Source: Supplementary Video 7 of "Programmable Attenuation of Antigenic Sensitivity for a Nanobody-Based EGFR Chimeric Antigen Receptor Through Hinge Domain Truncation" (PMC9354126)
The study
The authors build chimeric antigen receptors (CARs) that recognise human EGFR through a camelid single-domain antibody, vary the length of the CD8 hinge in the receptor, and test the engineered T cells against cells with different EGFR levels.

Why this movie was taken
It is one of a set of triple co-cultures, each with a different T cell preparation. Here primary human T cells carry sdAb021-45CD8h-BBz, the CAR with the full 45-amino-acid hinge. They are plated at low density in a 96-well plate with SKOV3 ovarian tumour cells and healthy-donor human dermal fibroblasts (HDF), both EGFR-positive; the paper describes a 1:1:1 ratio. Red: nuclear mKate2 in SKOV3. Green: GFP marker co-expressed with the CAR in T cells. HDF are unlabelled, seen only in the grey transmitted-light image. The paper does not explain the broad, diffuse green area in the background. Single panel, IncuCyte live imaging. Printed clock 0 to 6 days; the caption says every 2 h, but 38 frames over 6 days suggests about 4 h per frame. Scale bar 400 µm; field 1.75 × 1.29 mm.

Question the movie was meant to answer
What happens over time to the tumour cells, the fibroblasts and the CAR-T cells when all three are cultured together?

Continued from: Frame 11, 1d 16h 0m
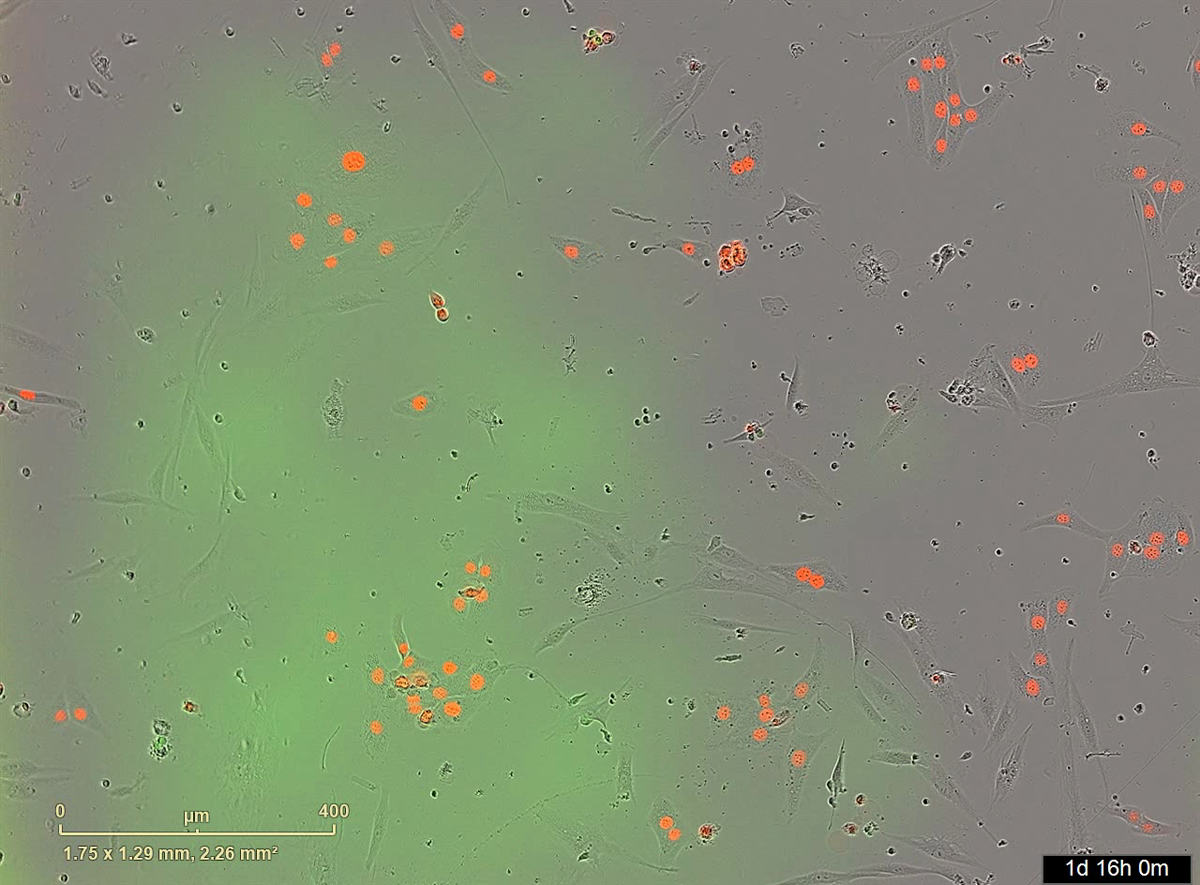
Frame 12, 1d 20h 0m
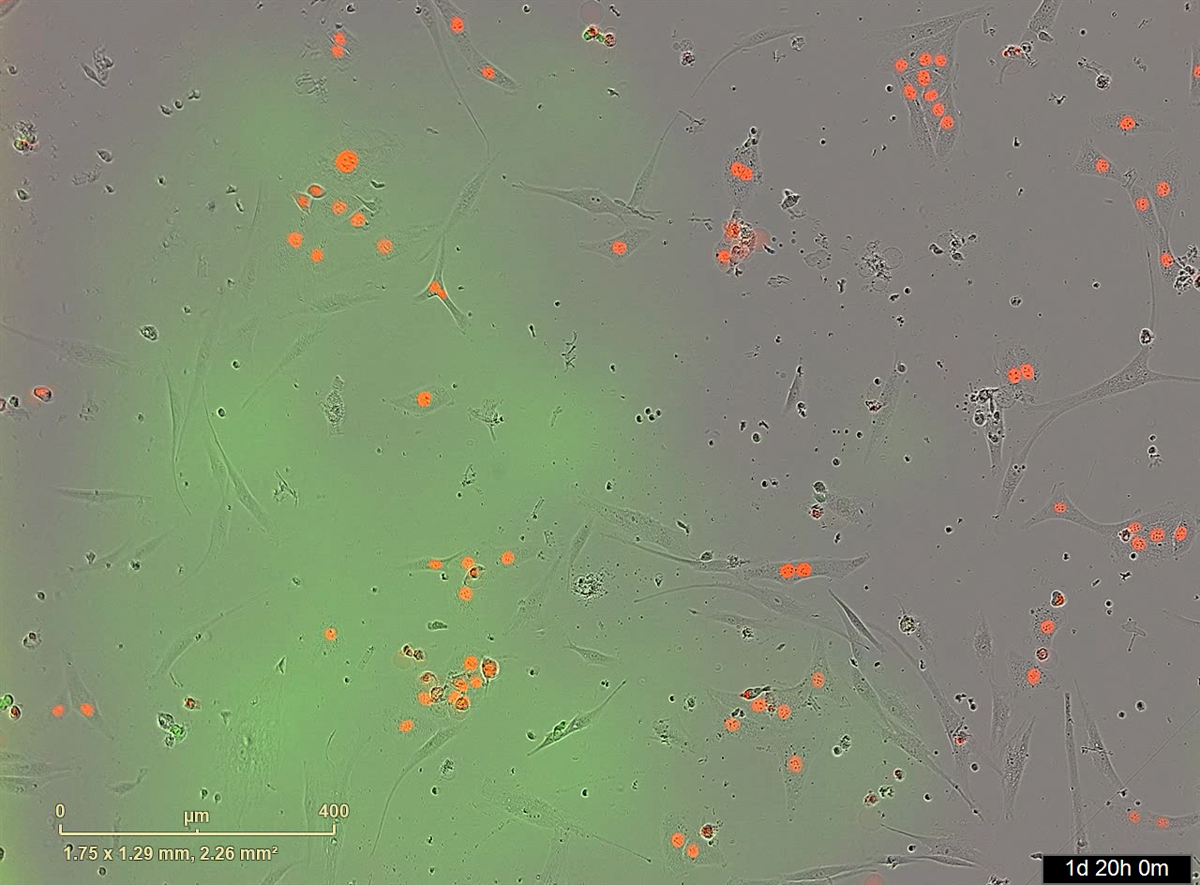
CAR-T attack is probably now reaching the lower-left tumour group, which had been growing sheltered. Its cells have drawn together, several are rounded with sharp dark borders, shrunken bodies lie at its upper edge, and fewer flat nuclei remain. Some may be in mitosis, but loss of spread cells makes death the likelier explanation for much of the rounding seen at 1d 16h. Two SKOV3 cells in the column at lower right have also rounded, while the upper-right group stays flat.

Near the centre, the collapsed SKOV3 body has fragmented and mKate2 now spreads beyond it, as expected when membranes fail after apoptosis. Rounding is not always fatal: a compact body or pair below the upper-left group seems to have re-spread into a three-armed cell.

A probable fibroblast right of centre has shrunk to a granular patch with a GFP-positive small cell against it, the best evidence yet for CAR-T attack on fibroblasts. Others still extend long processes. GFP-positive cells remain few, without clear expansion.

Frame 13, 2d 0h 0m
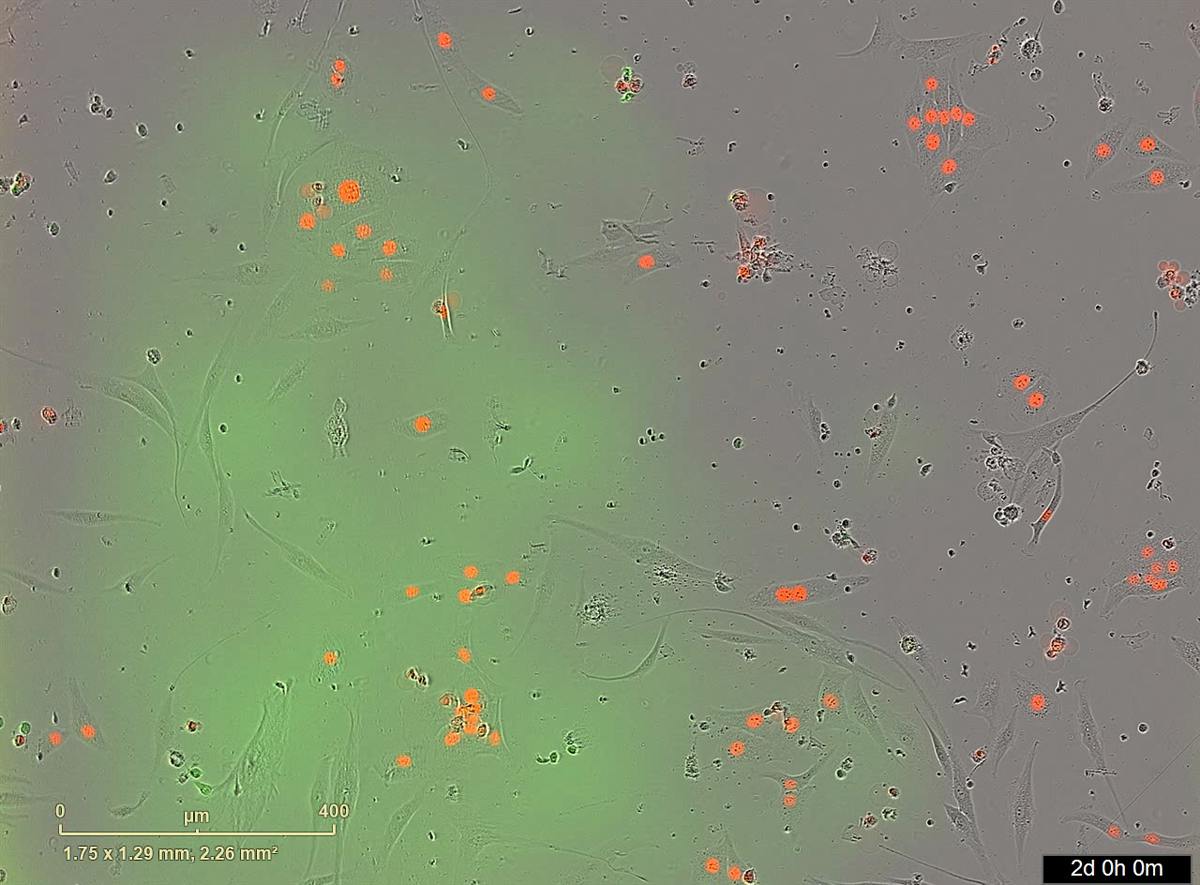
CAR-T killing is spreading from cell to cell and now takes more targets per interval than before. Above the older SKOV3 remnants near the upper centre, a spread pair has collapsed; a GFP-positive small cell lies against a shrunken body there, with mKate2 in a ballooned bleb. Similar swelling and leakage mark a cell at the end of the right-hand column and rounded cells in the upper-left group, probably apoptosis passing into secondary necrosis. The three-armed cell that I took to have recovered from rounding has also shrivelled and leaked mKate2, so its recovery was brief at best.

Probable fibroblasts are dying too: a contracted spindle with a GFP-positive small cell on it, right of the lower-left tumour group, has collapsed to small bodies. Others remain long and spread.

Killing is still incomplete. The lower-left group is compact but keeps several intact nuclei, the upper-right group stays flat, and one lower SKOV3 cell appears to have divided. CAR-T expansion is still not evident.

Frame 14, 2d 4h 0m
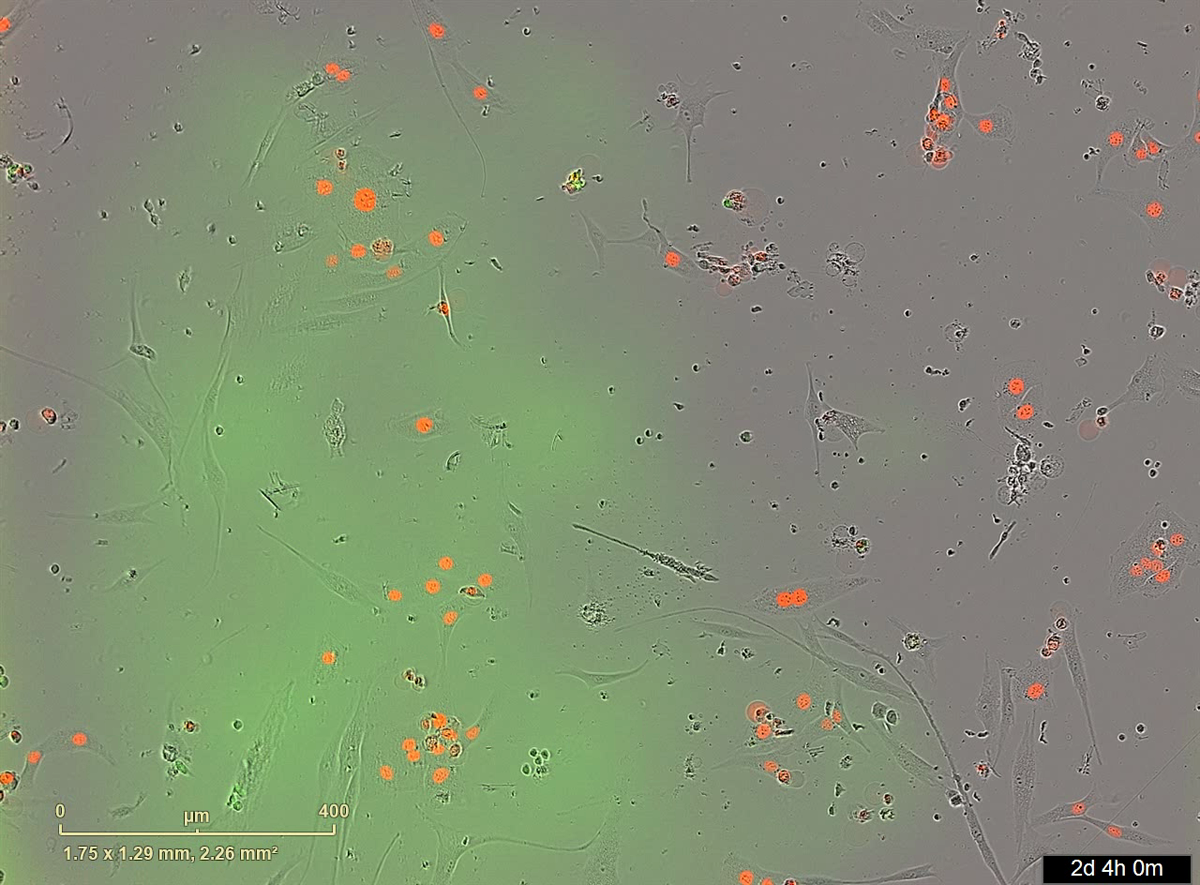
CAR-T killing has probably broken into the upper-right tumour group, the largest that had stayed flat. Within four hours most of its SKOV3 cells have pulled together, rounded and blebbed, and mKate2 has leaked into swollen bodies at the lower end. One neighbour remains spread. Mitosis could explain some rounding, but not this leakage.

Probable fibroblasts are dying too. The long, broad cell near the centre, which had a small round cell at its tip, has shrunk to a dark, granular rod, consistent with apoptotic contraction. On the right, the cells around a large fibroblast have become a cluster of granular bodies. The fibroblast itself may have died or moved up along its process, where a similar spread cell now lies.

Two SKOV3 cells beside that debris stay flat with smooth nuclei, and the right-hand group still has about five, which favours contact killing over diffuse toxicity. One cell near the upper right edge has probably divided. GFP-positive cells stay few, so killing is advancing without visible CAR-T expansion.

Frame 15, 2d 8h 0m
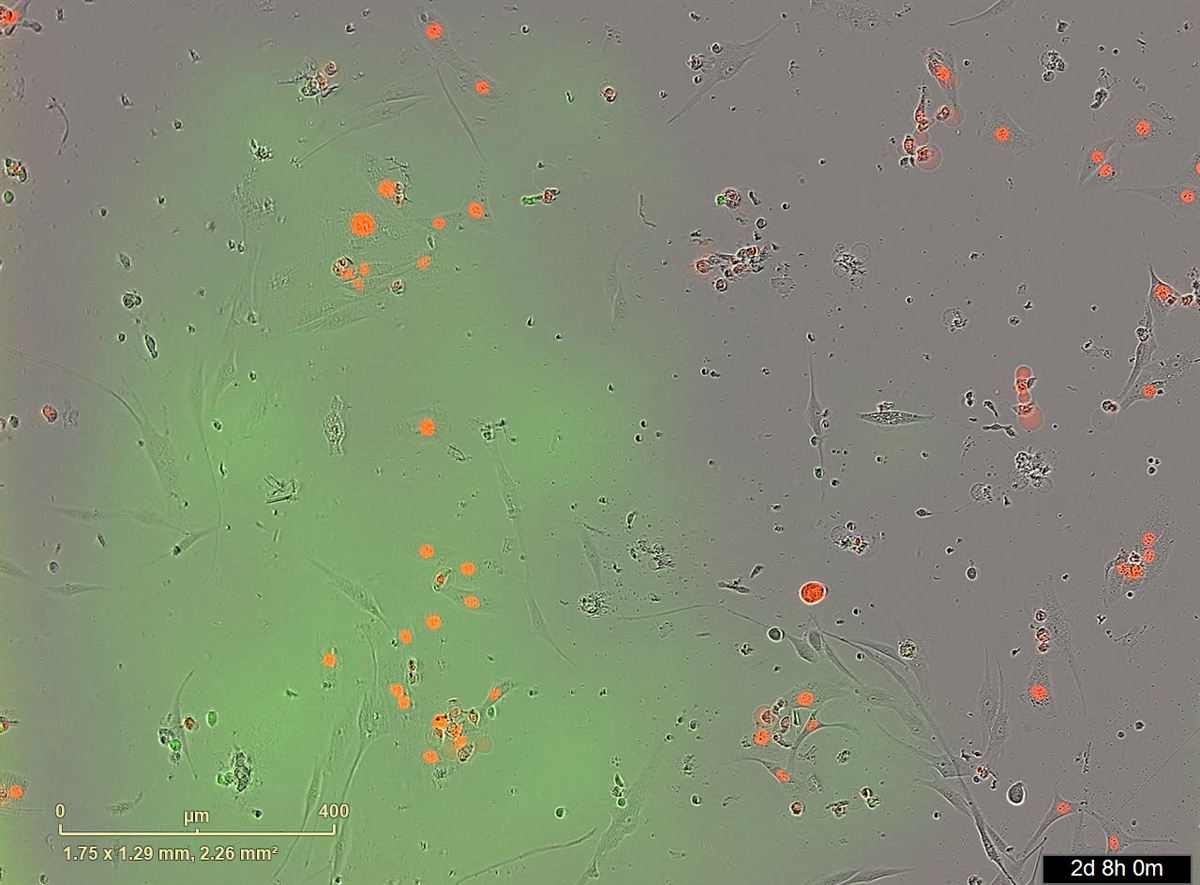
CAR-T killing is now reaching SKOV3 cells that had been spared beside debris. The two I cited last time, flat with smooth nuclei, have both collapsed within four hours into shrunken bodies with mKate2 in ballooned blebs. Small elongated cells, probably motile T cells, lie just beside them, so delayed contact still fits, but their earlier survival no longer argues strongly against diffuse toxicity. A pair at the top of the upper-left area and the cell beside the upper-central remnants have also collapsed. The upper-right group is reduced to remnants and little more than one attached cell.

Probable fibroblasts remain under attack. The dark rod has fragmented, confirming its death, and a star-shaped cell right of centre has contracted into a granular spindle with small cells on it. A neighbouring spindle carrying several small round cells stays spread, so contact is not immediately lethal.

One spread, binucleate SKOV3 cell has become a smooth sphere filled with mKate2, probably mitosis after nuclear-envelope breakdown. T cell expansion is still not evident.

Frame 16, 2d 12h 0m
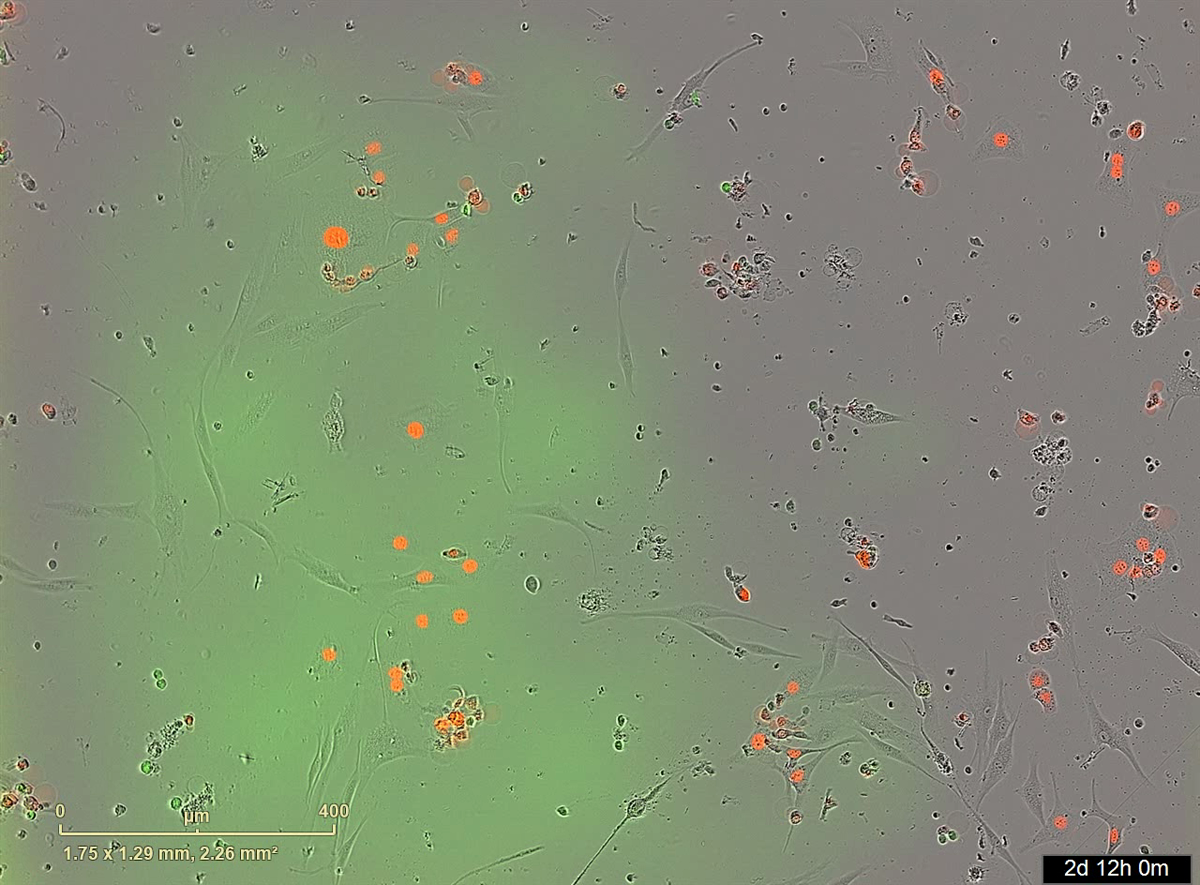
CAR-T contact is proving lethal with a delay. The probable fibroblast that stayed spread with several small round cells on it at 2d 8h has now collapsed to a small dark body, with such cells still around it. Its granular neighbour holds on. At lower left, another probable fibroblast beside GFP-positive cells has broken into a granular trail, with GFP-positive cells still close by.

Among SKOV3 cells, one at the lower end of the right-edge column has gone from spread to blebbed with leaking mKate2, and the spindle beside it is now granular debris. One of the top pair has also collapsed. The mKate2-filled sphere left no flat daughters, only condensed bodies on either side. If they derive from it, it probably died during or soon after mitosis, or was never dividing.

Some targets persist: a lower-right SKOV3 cell has probably divided, a right-hand group keeps four smooth nuclei around small bodies, and many fibroblasts stay spread. CAR-T expansion is still not evident.

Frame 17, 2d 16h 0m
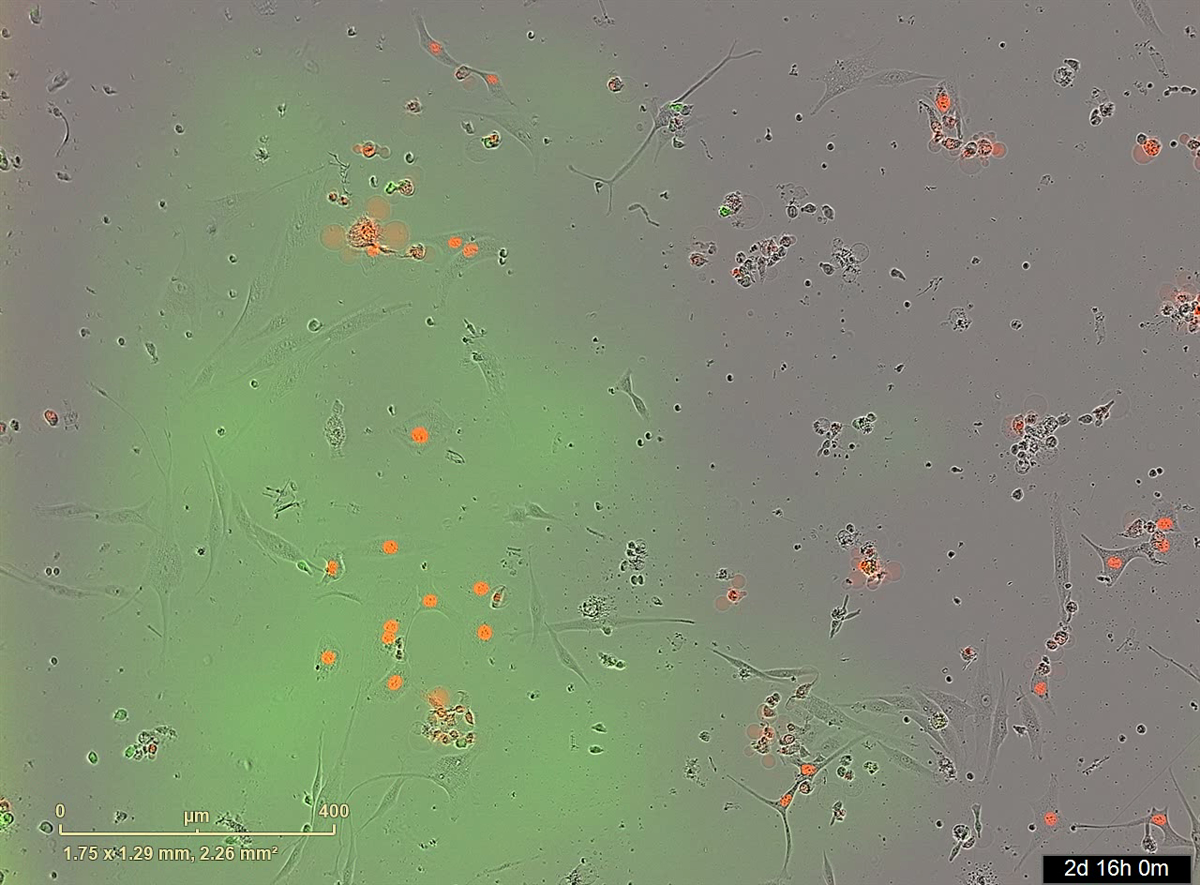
CAR-T killing has probably cleared most of the right-edge SKOV3 column. The cells that were spread there, including the binucleate one, are gone, leaving a rounded cell and a body cluster with mKate2 in ballooned blebs. The nearby isolated SKOV3 cell is also missing, probably now among adjoining remnants. Further left, an SKOV3 cell with one very large nucleus has collapsed into a blebbing, leaking mass, so apparently enlarged or polyploid cells are not spared.

The granular fibroblast that had held on is now a few small bodies, one GFP-positive, again fitting delayed lethal contact. A GFP-positive cell still rides on the long fibroblast near the top, which remains spread.

Survivors persist unevenly. The lower-left group keeps its flat nuclei, though a GFP-positive cell now lies beside one, and the surviving SKOV3 cell at the top has probably divided. Small round and teardrop-shaped cells crowd the debris right of centre, perhaps the first local T cell gathering, but without clear GFP they do not establish expansion.

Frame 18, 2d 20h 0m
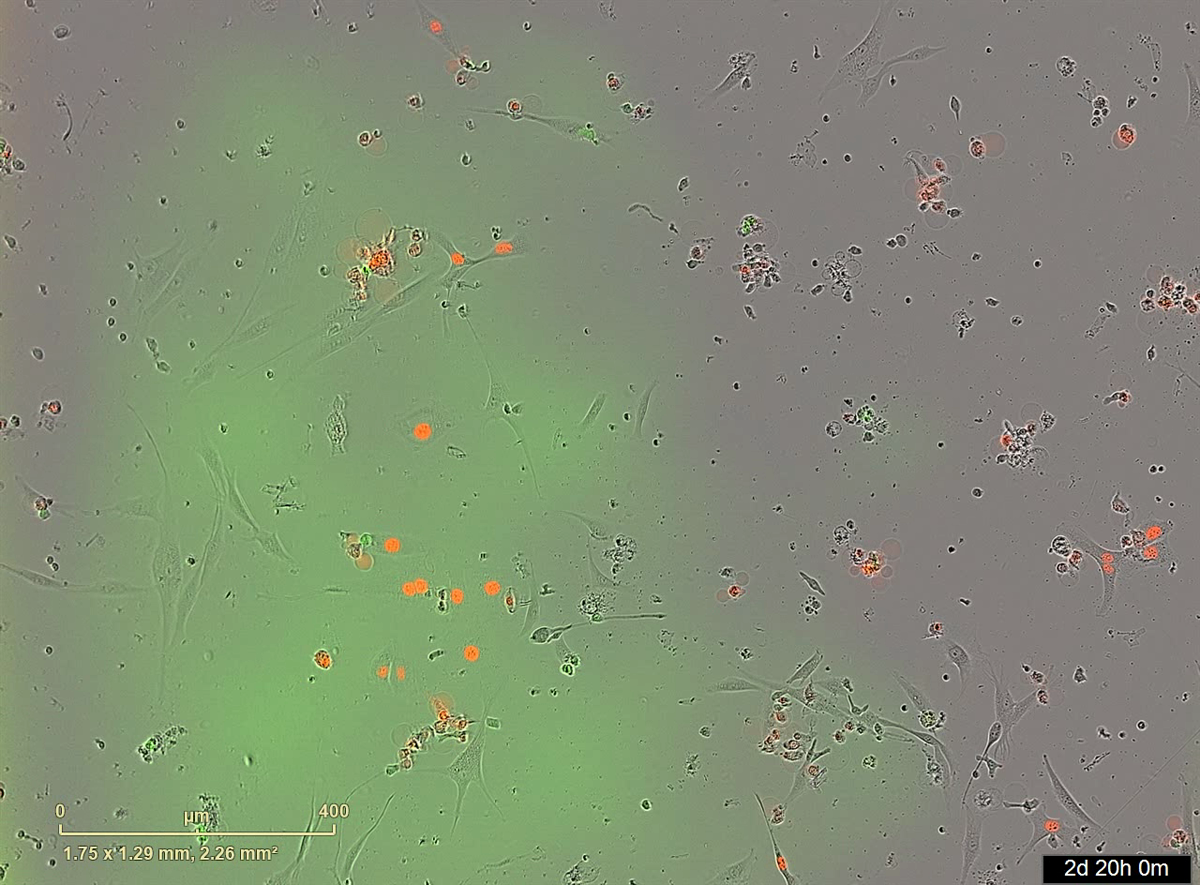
CAR-T contact is probably now killing within the lower-left tumour group. The SKOV3 cell flanked by a GFP-positive cell at 2d 16h has collapsed into swollen bodies leaking mKate2, with GFP still against them. Another flat cell on the group's edge has rounded and condensed, which is more ambiguous. Neighbours remain flat, and one has resolved into paired nuclei, probably by division.

The remaining attached cell of the upper-right group has collapsed and leaked mKate2. One of the dividing pair at the top is gone, leaving bodies near its position, and a spread cell at the lower right edge is now blebbed. Yet the right-hand group survives and may have gained a nucleus.

Fibroblast cover is also thinning: several in the lower-right bundle are missing or narrowed, and one beside GFP-positive bodies near the centre has contracted to a rounded body with a tail. The long upper fibroblast that carried a GFP-positive cell has left its place, dead or migrated. CAR-T expansion is still not evident.

